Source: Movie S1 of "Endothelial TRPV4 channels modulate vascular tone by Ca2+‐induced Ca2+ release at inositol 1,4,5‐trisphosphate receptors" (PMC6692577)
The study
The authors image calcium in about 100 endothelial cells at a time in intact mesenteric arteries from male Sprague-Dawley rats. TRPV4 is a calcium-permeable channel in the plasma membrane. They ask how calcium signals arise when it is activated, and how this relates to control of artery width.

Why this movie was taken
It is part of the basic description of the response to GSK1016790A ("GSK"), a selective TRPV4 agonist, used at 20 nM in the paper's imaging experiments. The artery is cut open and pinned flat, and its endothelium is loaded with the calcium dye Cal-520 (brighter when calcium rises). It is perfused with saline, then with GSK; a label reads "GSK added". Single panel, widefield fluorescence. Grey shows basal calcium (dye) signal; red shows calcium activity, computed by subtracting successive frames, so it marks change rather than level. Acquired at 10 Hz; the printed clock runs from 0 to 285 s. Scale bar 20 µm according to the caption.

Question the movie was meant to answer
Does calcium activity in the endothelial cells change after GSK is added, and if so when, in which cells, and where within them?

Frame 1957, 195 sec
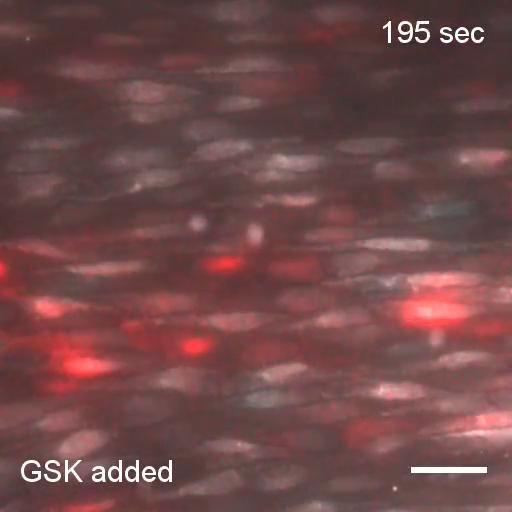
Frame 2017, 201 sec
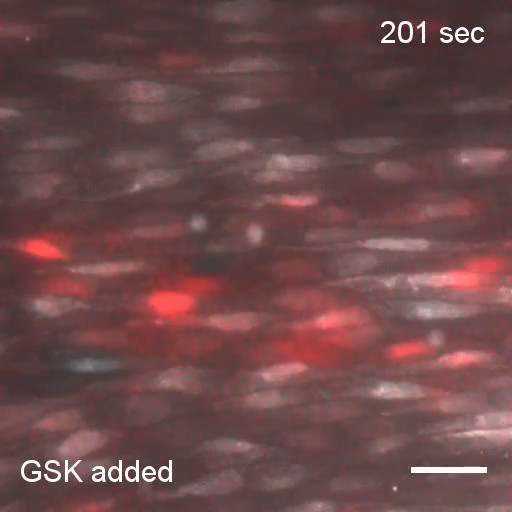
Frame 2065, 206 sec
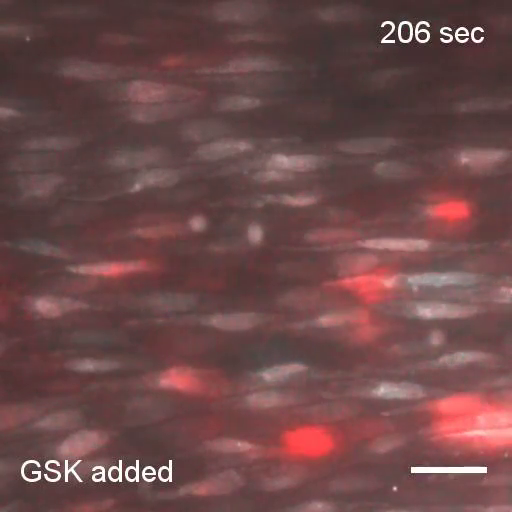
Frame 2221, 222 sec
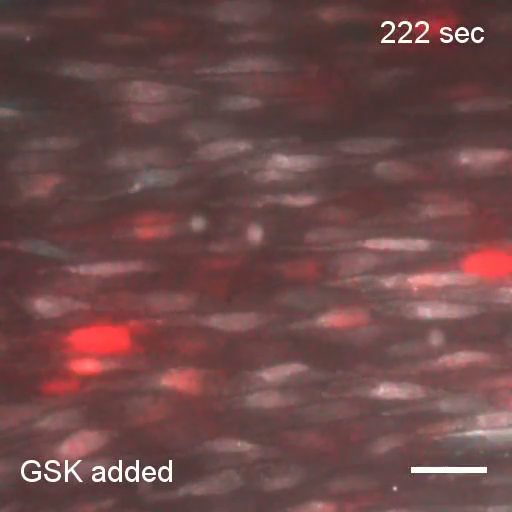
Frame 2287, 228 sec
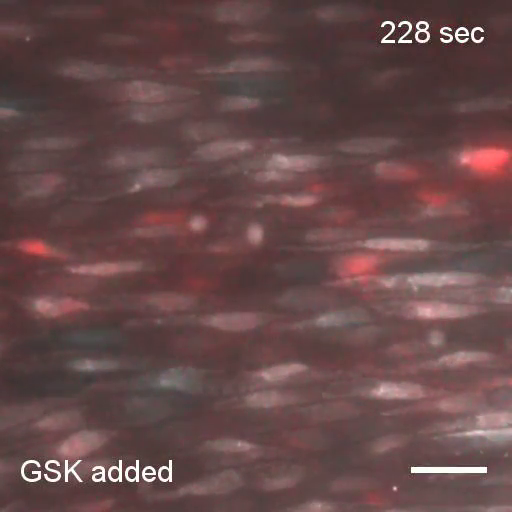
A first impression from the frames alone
Two calcium rises from separate cells appear to converge on one junction and stop there. Frames: at 204 s the bright elongated cell and a second cell below and to its left are both strongly active, with a gap between them. At 206 s activity has left most of both bodies. It now sits as a three-cornered patch at the near end of the upper cell, with an arm running across the cell axes into the near end of the lower cell. The upper cell's body is already falling. By 212 s the region is quiet or falling and no wave has gone on past it. Established: regenerative calcium waves leave refractory cytosol behind them, so colliding waves extinguish each other. Inference: collisions between independently started waves could limit spread to small groups, as an alternative to weak gap-junction coupling. The junction could instead be a shared late-firing site or a third cell.

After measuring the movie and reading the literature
Two calcium waves meet at cell edges
In one event, calcium rises in two neighbouring artery-lining cells ran towards each other and ended where the cells meet, but nothing here shows that meeting stopped them, and the same group had already reported that such waves cancel on meeting.

The test that would decide this claim, whether waves end more often against another wave than against a resting cell, could not be run: the movie has no cell outlines and merged events cannot be split. What follows concerns one event with two waves.

Calcium waves in these endothelial cells start at a point, run along the long cell and sometimes enter a neighbour. The first reader saw two converge at 204-206 s and suggested that collisions extinguish waves and keep groups small. The convergence is real. The upper cell's front moves from right to left between 201.2 and 205.1 s at about 7 um/s, normal here. The lower cell starts at 199.6 s and spreads to its right edge by 202-203.6 s. They meet at about 204 s. The upper wave is first seen near the image edge, so its origin is unknown.

The three-cornered patch at 206 s is a display effect: red lasts about 3 s after a front, so it marks the last-reached ends of both cells. A dim third cell rises weakly afterwards, so 'nothing went past' is insecure.

Was meeting needed? One clean control says not necessarily: at 193-195 s a wave in the cell to the right stopped towards the lower cell with nothing coming the other way. A second control is confounded: the upper cell fired again at 220-229 s and again did not enter the lower cell, but that cell had just been partly active. The third cell then rose strongly. It followed the upper cell in two of two examined firings, yet also fired once without it.

Across the movie, 34 of 78 events had a single origin and almost no nearby activity, so many waves end unopposed. Two measurements speak against my reading. At threshold 70 isolated events are larger than single-origin events overall (1057 v 760 px median; near equal at 80 and 95), as expected if neighbours limited spread. And a median length of 13 um means many events probably end inside cells, so I claim border arrest only for the waves named, at about 55%, with extinction at 25%. Movie S2 shows borders can be crossed; no meeting was seen there, and S3 is too coarsely sampled.

The source paper discusses refractory receptors but, in the text and figures I opened (1, 2, S5), shows no meeting waves; Figures 3-11 and most supplementary figures were not opened as images. The same group had already reported annihilation on collision in rat carotid endothelium under acetylcholine. What remains is one ambiguous example under a TRPV4 agonist.

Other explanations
1. Mutual extinction at the contact (about 25%). For: fronts arrive within about 0.5-2 s; waves leave refractory cytosol (established); annihilation reported in rat endothelium under ACh (PMC4836367); isolated events larger at threshold 70. Against: 1 of 1 clean control stops without an opponent (a check C). One event cannot separate this from border arrest.
2. Recent firing of the next cell (about 15%). For: the cell right of the lower cell fired at about 195 s, about 8 s before the lower wave arrived. Against: does not explain the stop of the upper wave at its left tip.
3. Third cell or shared late-firing site making the patch (about 5%). For: dim gap between cells, a late third-cell rise. Against: the patch continues both onset gradients, and the third cell lies above it and peaks later.
Display and optics, separate from the cause of the stop: lagged subtraction makes the 206 s shape, but not the opposed onset gradients; widefield blur may make the faint arm and part of the third-cell rise, and cannot be removed without raw data.

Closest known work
Nearest: PMC4836367 (opened in passages), same group, rat carotid endothelium, ACh: 'as the paths of Ca2+ waves from different initiating sites crossed, annihilation occurred on collision'. Same: waves from separate sites meet and end in intact rat endothelium. Different: ACh rather than a TRPV4 agonist, carotid rather than mesenteric artery, large multicellular waves. It also shows that IP3 release in several cells at once spreads further. Left as new: only one unproven example under a TRPV4 agonist in mesenteric artery.
PMC6692577 (source, opened): refractory receptors, intercellular waves; no collision passage found.
PMC5317010 (passages): refractory periods and waves in fly discs.
Searched inside for collision, annihilation and refractory terms without a match: PMC2928752, PMC6312409, PMC7139994, PMC9328419. PMC10952239: multicellular waves, no collision match.

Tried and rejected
Autocorrelation gave no clear negative lobe, so the subtraction lag was not fixed; about 3 s is the width of the red. Saturated or flattened cores: onset times used instead of peaks. Movie S2 component labelling was broken up by the drawn outlines. Kymograph E was unusable across the gap. The target itself merged into one edge-touching, four-origin component and so is not among the 78 events. My earlier statement that thresholds 70 and 95 give the same picture was too strong and is withdrawn. Chance-coincidence null and cell-outline test not run.

